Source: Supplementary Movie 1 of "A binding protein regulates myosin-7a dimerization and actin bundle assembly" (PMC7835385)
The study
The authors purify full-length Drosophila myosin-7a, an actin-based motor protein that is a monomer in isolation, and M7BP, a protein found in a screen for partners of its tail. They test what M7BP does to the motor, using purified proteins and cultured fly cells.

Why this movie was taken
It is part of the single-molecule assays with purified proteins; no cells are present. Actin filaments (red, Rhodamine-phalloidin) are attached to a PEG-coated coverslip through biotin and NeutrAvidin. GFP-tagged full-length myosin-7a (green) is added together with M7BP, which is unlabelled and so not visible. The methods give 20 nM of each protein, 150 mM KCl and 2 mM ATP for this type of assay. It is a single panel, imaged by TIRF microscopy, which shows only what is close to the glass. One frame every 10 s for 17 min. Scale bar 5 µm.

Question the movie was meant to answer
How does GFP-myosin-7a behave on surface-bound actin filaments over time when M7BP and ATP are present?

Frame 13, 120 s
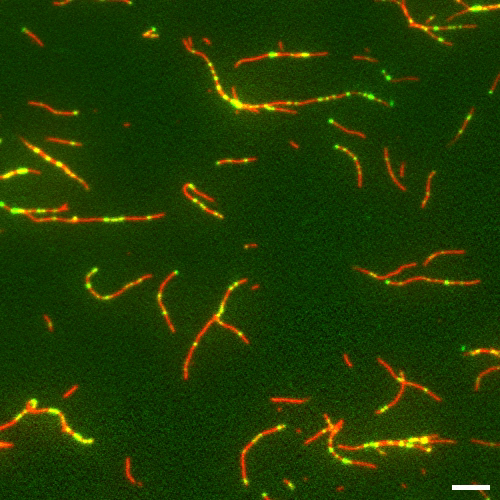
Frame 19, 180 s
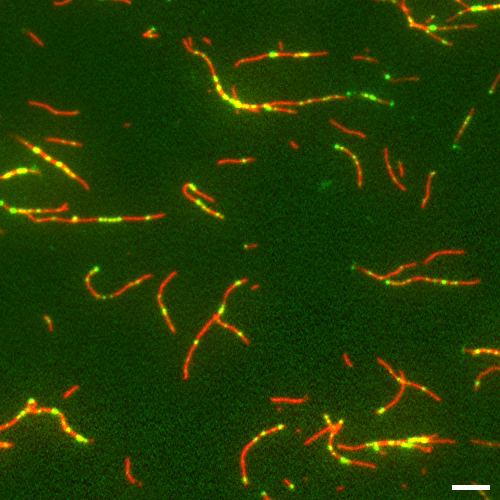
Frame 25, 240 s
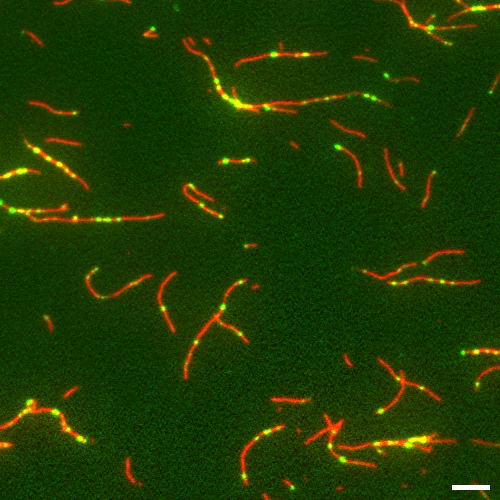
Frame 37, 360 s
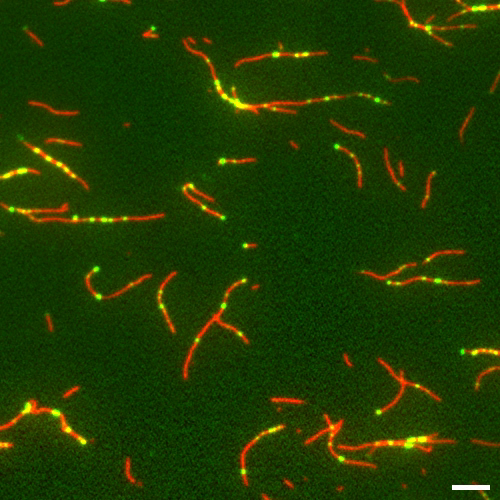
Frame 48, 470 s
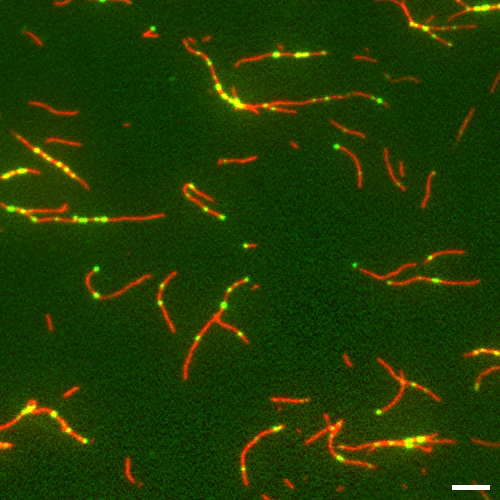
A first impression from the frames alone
Motors occupy the end that walkers on the same filament move away from. Seen: a compact myosin-7a group appears at the upper-left end by 80 s and stays there without visible movement to about 140 s, then is dim at 170 s. From 800 s another group lies inside the same filament and creeps toward the opposite, lower-right end, by under 1 µm to 1010 s, while the upper-left end again holds motors from about 800 to 860 s. If all motors go toward the barbed end, the upper-left end is the pointed end. A group that waits there is not explained by walking to the barbed end and lingering. Inference: the motor or M7BP may bind the pointed end or an exposed end in a non-walking state, the end may be glass-anchored, or two antiparallel filaments may overlap. This weakens the use of end spots as a polarity mark.

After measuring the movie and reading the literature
Motors land, nearly still, at filament's starting end
Bright myosin-7a groups landed twice at the end of one actin filament that walkers leave from and stayed nearly still for 80-90 s, but slow or still groups also occur elsewhere on actin, so nothing shows that this end is special.

What cannot be tested comes first: actin polarity is not labelled, M7BP is invisible, and the brightest spot is saturated. Polarity is inferred from walkers, and no mechanism for holding a motor at an end can be shown.

Myosin-7a is expected to walk to the barbed end, so groups resting where walkers set out would be unusual. On this short filament they did so in 2 of 2 bouts: the upper-left end lit up in one frame at 80 s and was dark by 180 s, then lit again from 800 to 870 s. Walkers early and late in the movie moved to the lower right. The first reader was right about occupancy and direction.

Were the groups still? Nearly. Bout 1 moved 2.0-2.5 nm/s in the walkers' direction, faster than any static spot (maximum 1.15 nm/s), but the red filament edge moved too, leaving about 1 nm/s. Bout 2 gave about 2 nm/s, but lost significance when its first and last frames were removed (p 0.12-0.18), and the kymograph tracker saw no movement. A walker on a 1.6-µm filament aside, a spot can drift this fast for other reasons. I therefore call creep tentative in one bout and unproven in the other.

Is the end special? Across simple filaments in this movie, with polarity set by the other tracks only, 5 of 9 groups starting within 0.6 µm of the starting end walked away, against 33 of 45 interior starts (p=0.42); speeds did not differ significantly (p=0.28). Landings there were not significantly in excess. Against this, 4 of 9 did not leave, one staying 690 s near the end of another filament, and nine tracks are too few to exclude a modest effect. Still spots also lie well inside filaments. In Movie 2 one group landed near a starting end and moved with the walkers at about 7 nm/s.

The best account, about 70%, is chance landing by complexes from the slow fraction, then detachment. A local tether is next (15%), a pointed-end state third (8%).

The source paper shows this field in Fig. 2B, with 7.7±4.4 nm/s and 302-s runs, and drops tracks displaced under 0.39 µm. Fig. 5F shows long end stays; M7BP alone does not bind actin. It does not discuss starting ends. The nearest other opened paper, on MYO7A in hair cells, also has moving and stationary molecules but no end test.

The reader's practical warning holds in a limited form: a briefly lit end in still frames does not identify the barbed end.

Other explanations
1. Local tether or glass-held end (about 15%). For: biotin/NeutrAvidin surface, two nearly still bouts at one place, static spots elsewhere, end edge itself shifts in bout 1. Against: the end is unoccupied for about 60 frames between bouts (kymograph), so no permanent sticky object; only 8 small detections lasting at least 5 frames far from actin, five of them adjacent.
2. Specific pointed-end or exposed-end binding without walking (about 8%). For: 4 of 9 near-end tracks do not walk away. Against: 5 of 9 do; no significant excess of landings or difference in speed. Low power.
3. Overlapping antiparallel filaments (about 3%). Against: red signal not raised at this end (104-116, up to 139 near the other end); no leftward walker. A very short overlap is not excluded.
4. End swing or colour leakage as the whole of the measured drift (not exclusive with the above; roughly one in three). For: red edge moves in bout 1; bout 2 depends on its end frames. It would restore the reader's 'no movement' without making the end special.
5. Reversed polarity (about 1%). Against: walkers in frames 1-5, 80-85 and 86-102 all go to lower right.

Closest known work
PMC7835385 (source, opened): same proteins and field, slow runs, landings, long end stays; does not score where runs begin. What is left as new is only the description of two short, nearly still stays at one starting end.
PMC12402077 (opened, passages): MYO7A in hair-cell stereocilia; dimers move toward barbed ends at 101±53 nm/s, other molecules stay put. Same: moving and stationary molecules. Differs: live cells, bundles, no pointed-end test.
PMC6858320 (abstract only): myosin 1b and the barbed end; other motor and end.
PMC9674292 (abstract only): VopF at pointed ends; not a myosin.
Five title/abstract searches returned no myosin with a specific pointed-end dwell.

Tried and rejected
Stage drift and spliced frames: none found. Permanent stuck spot: rejected, end unoccupied between bouts. Landing excess at starting ends: not significant. Motor counting: impossible, bout 1 saturated. My first reading, that both bouts clearly creep forward: narrowed, because bout 2 loses significance without its end frames and bout 1 shares motion with the red edge. Filament 18 dropped as support: its polarity came only from the track being scored. A bright spot on 1.6-µm filament 14 moved 1.84±0.25 nm/s in frames 81-88, showing that a spot on a short filament can drift at this speed without a demonstrated walk. A further attempted reference (435, 251) was too noisy. Tests that cannot be run here: polarity-marked actin, a capped or severed end, imaging M7BP in this field.

